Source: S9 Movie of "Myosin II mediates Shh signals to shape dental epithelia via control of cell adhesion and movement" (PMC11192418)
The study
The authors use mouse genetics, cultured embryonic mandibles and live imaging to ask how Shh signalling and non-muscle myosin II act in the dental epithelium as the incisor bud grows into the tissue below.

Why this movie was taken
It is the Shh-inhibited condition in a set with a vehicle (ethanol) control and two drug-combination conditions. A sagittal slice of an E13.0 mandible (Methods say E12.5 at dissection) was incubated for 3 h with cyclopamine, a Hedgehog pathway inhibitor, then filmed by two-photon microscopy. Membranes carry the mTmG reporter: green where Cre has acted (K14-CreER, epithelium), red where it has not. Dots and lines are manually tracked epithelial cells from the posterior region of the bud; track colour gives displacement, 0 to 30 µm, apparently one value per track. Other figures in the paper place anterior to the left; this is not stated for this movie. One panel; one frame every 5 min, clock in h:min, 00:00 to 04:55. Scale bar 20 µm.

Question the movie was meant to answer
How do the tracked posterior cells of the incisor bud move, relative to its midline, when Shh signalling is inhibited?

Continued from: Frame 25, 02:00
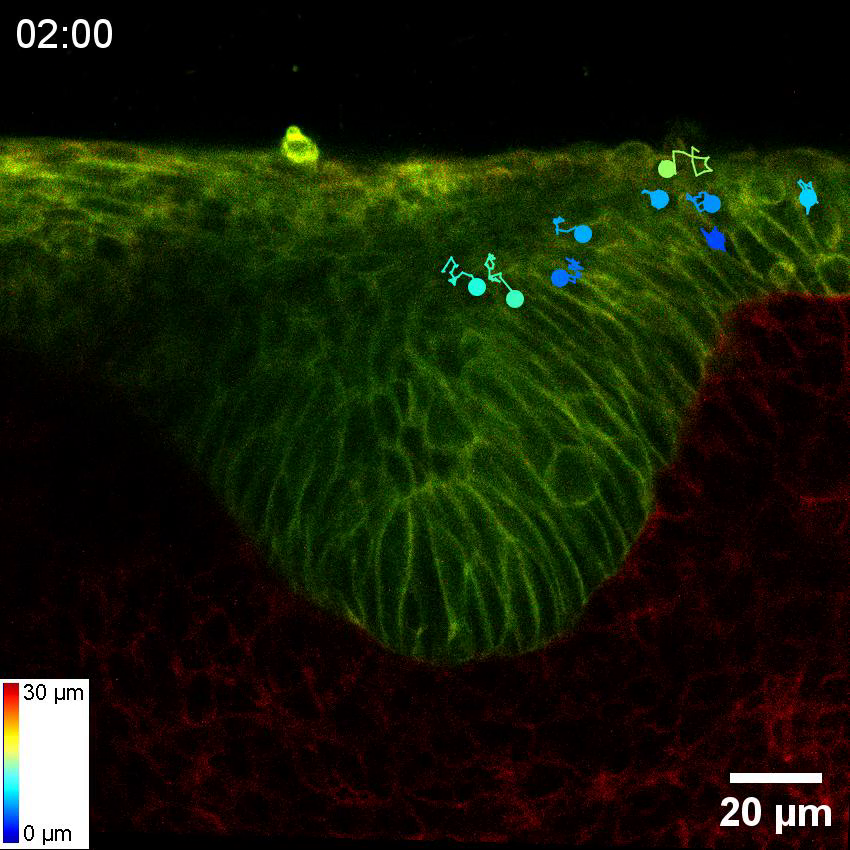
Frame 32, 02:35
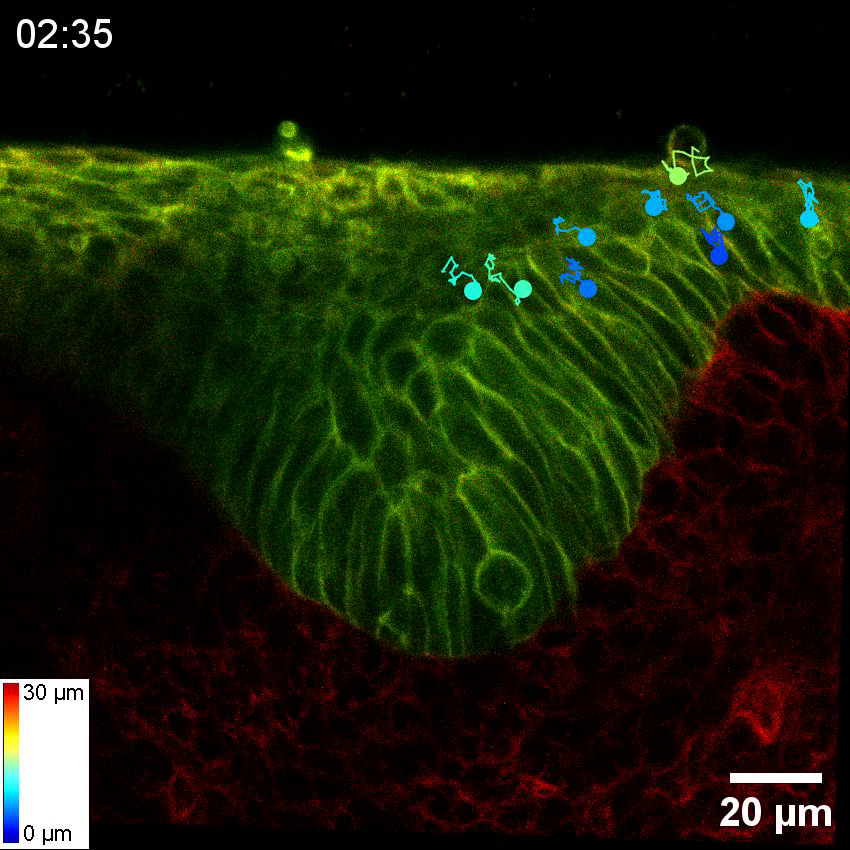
Posterior cells still do not converge; the clearest movement carries one away from the midline. The deeper cell behind the midline pair travels about 6 µm away and 2.5 µm down, mostly in small successive steps from 02:05 to 02:25, along the slant of the basal cells. The cell above it barely shifts, so this is probably local rearrangement rather than whole-slice drift. The midline pair separates from about 8.5 to 11 µm without intercalating. The surface cell also gives back about 4.5 µm of its inward gain by 02:25 and recovers only half of it, so the covering layer is not sliding steadily toward the midline.

Farther back, several cells sink about 3–4.5 µm. The posterior surface drops about 3.5 µm while the shoulder boundary changes less, so the epithelium there may be flattening. The tip rises about 1.5 µm, and membrane outlines change throughout the core and mesenchyme, so a new optical depth could explain part of this. Nothing indicates deepening under cyclopamine.

The long-lived round cell fades after 02:20 without visible daughters. Another appears nearer the tip from 02:25, too far away to be the same cell; it may be mitotic or newly in plane.

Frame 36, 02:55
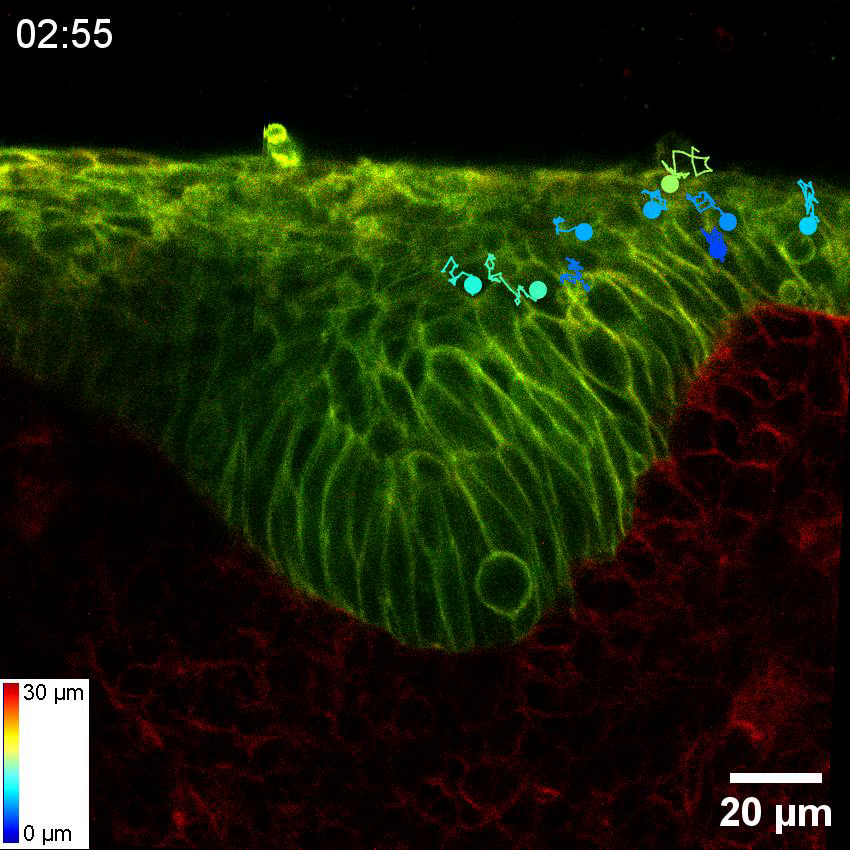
The posterior cells still do not converge: the posterior member of the midline pair moves about 3 µm farther away, mostly after 02:45, while its anterior neighbour barely shifts sideways. Their spacing grows from about 11 to 14 µm, so under cyclopamine they are increasingly dispersing, although earlier separations partly reversed. The upper cell behind them moves only about 1 µm toward the midline, arguing against whole-slice drift.

The deeper cell behind the pair loses its track marker at 02:55. Nearby membranes brighten and a broad oval cell appears just below; the tracked cell probably left the plane or could no longer be followed, since death or division is not visible.

The posterior shoulder and overlying surface sink about 2 µm together, carrying the most posterior cell, while the bud tip holds its depth. The round cell near the tip stays about 12 µm wide and undivided since 02:25. That persistence favours a real rounded cell, probably mitotic, over a fleeting depth effect.

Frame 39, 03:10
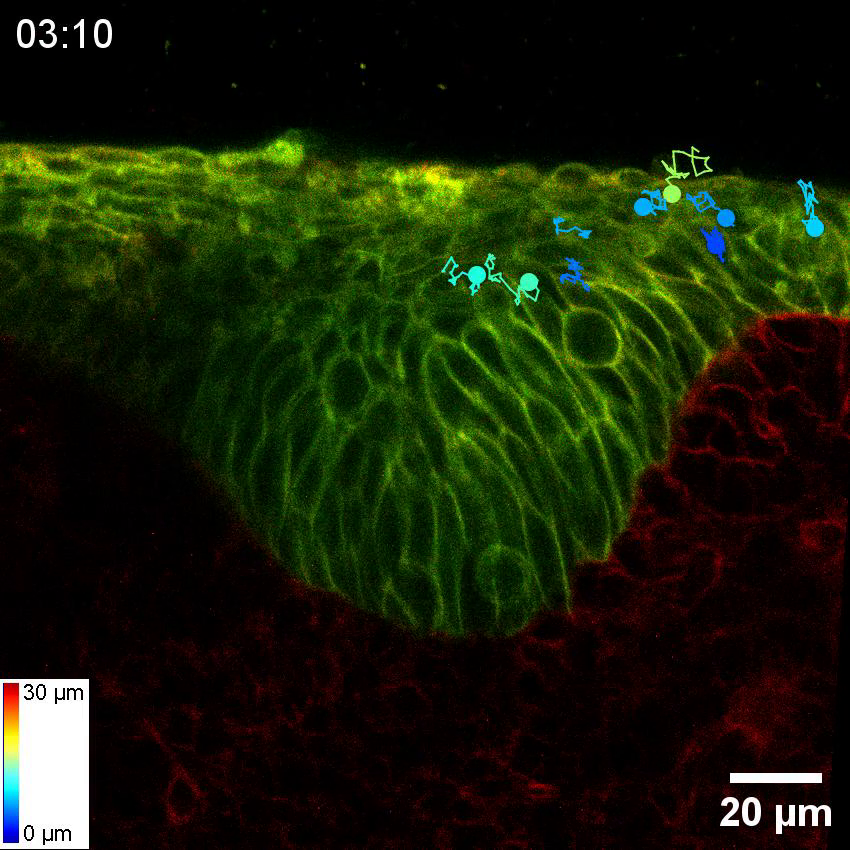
A posterior epithelial cell rounds up here, probably to enter mitosis. The oval cell just below the lost track becomes a crisp circle about 12–13 µm wide by 03:10. It rises about 3 µm toward the surface, but the midline pair and the bud tip rise by 2–3 µm as well, so it is probably carried with the tissue rather than pushing past its narrow, slanted neighbours. In other epithelia, mitotic rounding is driven by cortical actomyosin and osmotic pressure; that force can jostle adjacent cells, but the movie does not show it doing so here. The round cell near the tip stays sharp until 03:05, then blurs without separable daughters, so division and loss of focus remain alternatives.

The midline pair draws together again, from about 14 to 11.5 µm, as the posterior cell returns about 2 µm toward the midline, mostly after 03:05. My reading of increasing dispersal at 02:55 was premature, and there is still no intercalation. The upper cell behind them loses its marker from 03:00, its fate unknown.

The tip rises about 3 µm while the posterior shoulder sinks about 2 µm, so cyclopamine-treated epithelium shows no deepening; tilt or changing depth may contribute.

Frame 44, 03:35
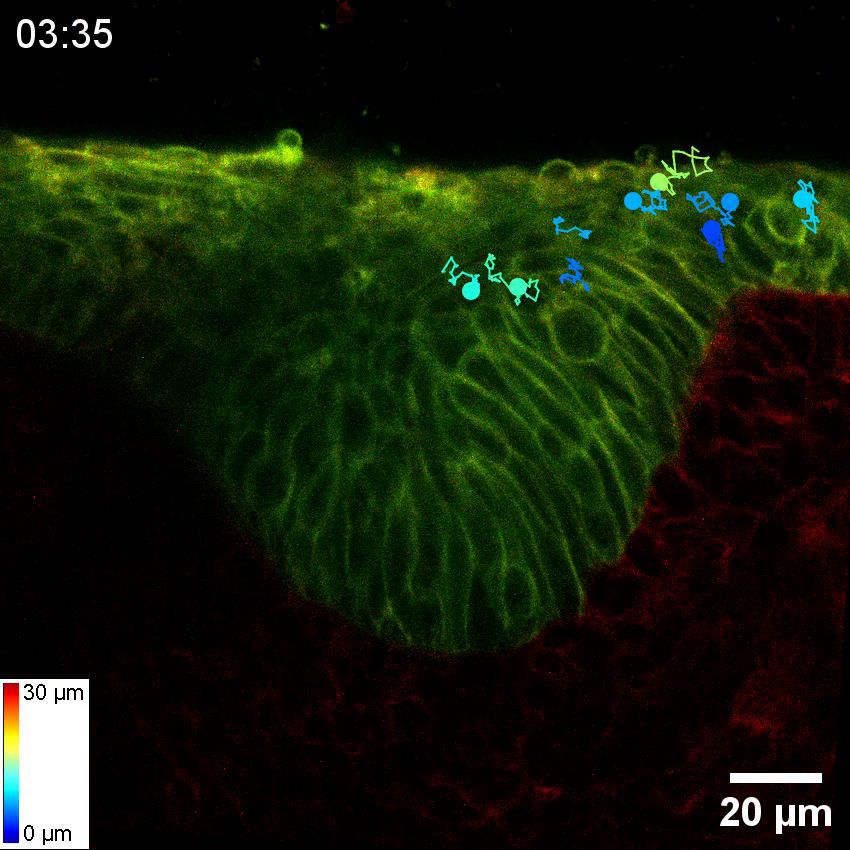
The upper posterior bud shifts toward the midline, but mostly as tissue carried together rather than by intercalation. The surface cell, its neighbour and the most posterior cell each gain about 2.5 µm, and the large round cell shifts by about 3 µm, while an anterior surface landmark moves only 1 µm the opposite way. The two cells nearest the midline close from about 11.5 to 10 µm and sink by 1–3.5 µm, remaining neighbours. This is the most coherent inward shift so far under cyclopamine, but it is small and may reverse like earlier ones.

The tip drops about 3.5 µm while the posterior shoulder rises about 5 µm, steepening the bud's flank. Deepening is possible, but outlines change abruptly around 03:20, so tilt or a new optical depth could produce much of this.

The round cell near the tip snaps back into focus at 03:20, still about 12 µm wide and undivided, then blurs again, so its fading at 03:10 was a change of depth. In that same frame the round posterior cell shows a doubled outline, then a single circle again, so it has not divided. About 40 min of rounding still fits mitosis. Another round cell, probably newly in plane, appears near the posterior shoulder.

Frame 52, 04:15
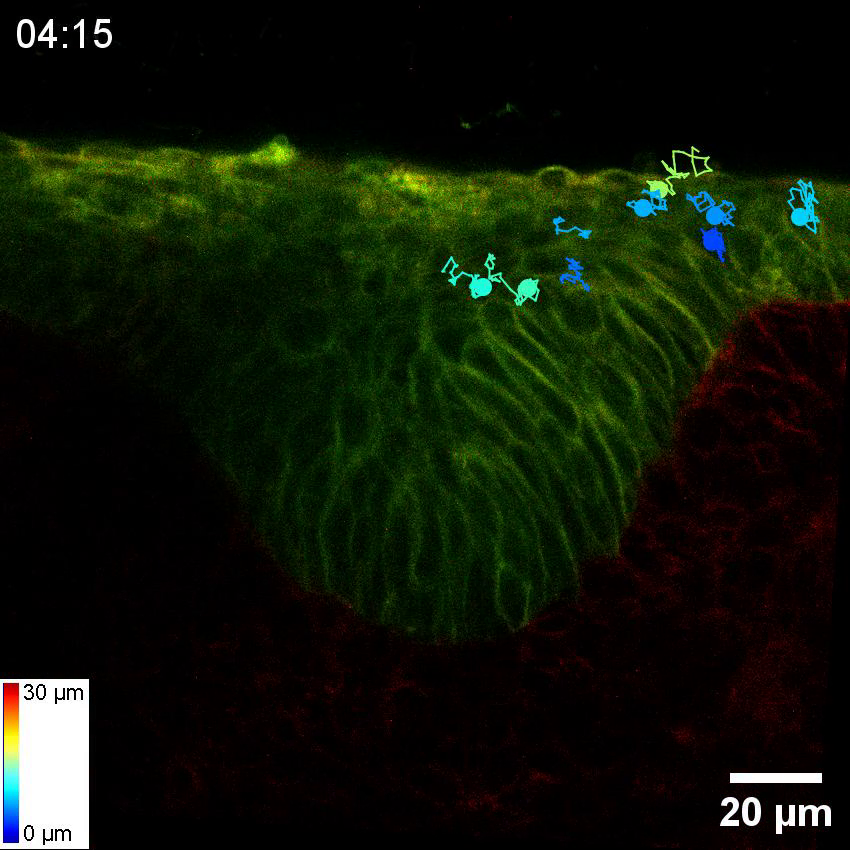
The modest inward shift of the upper posterior bud does not build into convergence under cyclopamine. The two cells nearest the midline move about 2 µm away from it together, keeping their 10 µm spacing without intercalating. The surface cell and the cell beneath it advance by another 3 and 1.5 µm until 03:50, then lose that and more by 04:15, the deeper one giving back 2 µm of its previous gain. Only one cell farther back moves inward overall, by about 3 µm.

The bud tip drops about 3.5 µm by 03:45–03:50, then rises about 6 µm, and the midline pair sinks and rises with it. The posterior shoulder and most posterior cell move oppositely, falling after 03:50. This coupled seesaw fits tilt or changing depth, so the deepening suggested at 03:35 was not sustained.

The large round posterior cell may divide at 03:45: its circle gives way in one frame to two smaller profiles across a bright membrane, and a single profile about 8–9 µm wide then persists there. A depth shift in the same frame is the alternative. The cell near the tip returns at 03:45 as a narrower ring, fate unclear, and the one at the shoulder sharpens, then is lost by 04:10. Basal cells keep their slant, so the epithelium stays organized but gains no measurable depth.

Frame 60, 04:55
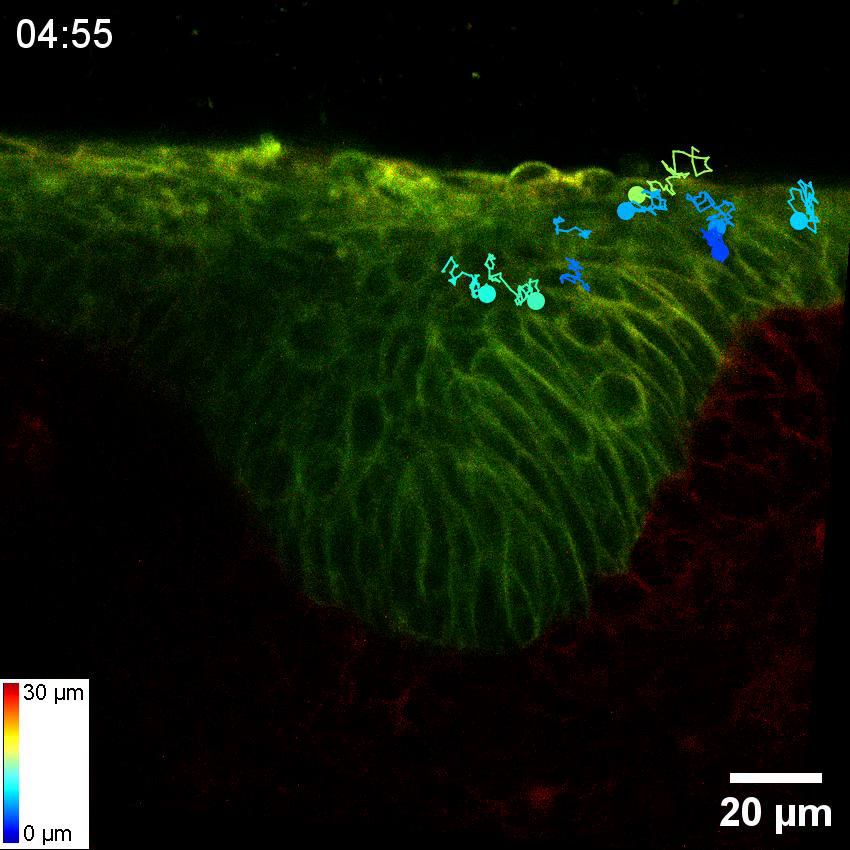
The covering layer slides toward the midline while deeper posterior cells still do not converge. The surface cell and its neighbour advance 4–5 µm, with more than half of this done by 04:35, together with a rounded surface cell. An anterior landmark moves only about 1.5 µm the same way, so this is probably local sheet sliding, reviving the idea doubted at 01:20. The midline pair instead shifts 1–1.5 µm posteriorly and sinks 1.5–2.5 µm, still as neighbours. The bud below moves posteriorly by about 2–4 µm and the tip drops about 2 µm in the same interval, so the pair is probably carried with it rather than moving off the bud's own midline.

In the lower posterior epithelium a faint oval profile sharpens into a circle about 11 µm wide by 04:40, probably mitotic rounding or entry into plane; it has not divided.

Across the movie, the midline pair ends roughly 10–14 µm from its start, deeper and more posterior. The bud's flanks also end several µm more posterior, so roughly half of the pair's outward drift is shared with the bud and the rest is modest. With Shh signalling inhibited, the deeper cells do not converge although the epithelium stays organized; attributing that to the drug requires the vehicle control.

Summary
The incisor bud is an epithelial ingrowth bordered by elongated basal cells, with suprabasal cells in its core. In other work, Shh supports invagination (PMC4760321) and suprabasal cells can intercalate toward the midline (PMC4784948). Here, with Smoothened blocked, the epithelium stays organized, but its posterior cells do not converge as a group.

Until 01:30 they mostly jostle and reverse. The two cells nearest the midline then shift posteriorly and deeper, most abruptly at 01:35–01:40, ending about 10 and 14 µm from their starts. They remain neighbours without intercalating. The two cells behind them also move posteriorly before their tracks end at 02:55–03:00. Inward motion is largely superficial and unsteady: the surface cell nets about 16 µm, 13 µm of it toward the midline, but loses about 4.5 µm of its gain around 02:00–02:25 before advancing again.

The tip repeatedly sinks and rises, usually opposite to the posterior shoulder, as tilt or changing depth would produce. Its depth below the surface is about 105 µm at both ends of the movie. Several cells round up, probably for mitosis, and two probably divide, at 01:35 and 03:45, each giving two smaller profiles across a bright membrane. Changing optical depth limits the reading throughout.

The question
Largely answered for this sample. Deeper posterior cells do not converge. Between 00:00 and 04:55 the midline pair shifts 9–11 µm posteriorly, and a cell farther back about 4.5 µm. Only the surface cell and its neighbour beneath make clear inward progress, about 13 and 6 µm. The most posterior cell mainly sinks with the surface.

The bud itself ends roughly 2–7 µm more posterior, depending on level, so about half of the pair's drift is shared with it. Relative to the bud's own midline the pair moves outward by only a few µm, and certainly not inward. The tilted image border suggests frames were realigned, adding uncertainty.

The vehicle-control movie (S8) contrasts clearly: its tracked posterior cells all move toward the midline, by about 8 to 33 µm, in sustained runs, and its bud deepens by about 8 µm. This supports loss of convergence as an effect of Shh inhibition, although each movie shows a single bud.

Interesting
1. The covering layer may shear over the bud. A bright cell on the anterior surface shifts about 9 µm away from the midline, in the same direction as the posterior surface cell (00:00 to 04:55), so their net motion resembles sliding in one direction rather than convergence. Low to moderate confidence: the posterior cell reverses at times and both surface cells may be loose. Test by tracking surface and deep cells on both sides in 3D, with and without myosin inhibition.

2. Posterior elongated cells change from nearly straight to arched (00:00 versus 02:55 and 04:55). They may bend as upper and lower tissue move differently. Low to moderate confidence, since a new plane could show this. Test with 3D segmentation of sparsely labelled cells and laser ablation to measure tension.

3. Rounded cells appear at many levels, including near the tip (02:55), and one stays round from about 01:05 to 02:20. Proliferation therefore probably continues without Shh signalling, as in molar placodes, where cyclopamine did not change BrdU labelling (PMC4760321). Slowed mitosis is only a guess. Test with H2B imaging in z-stacks and phospho-histone H3, comparing vehicle with cyclopamine.

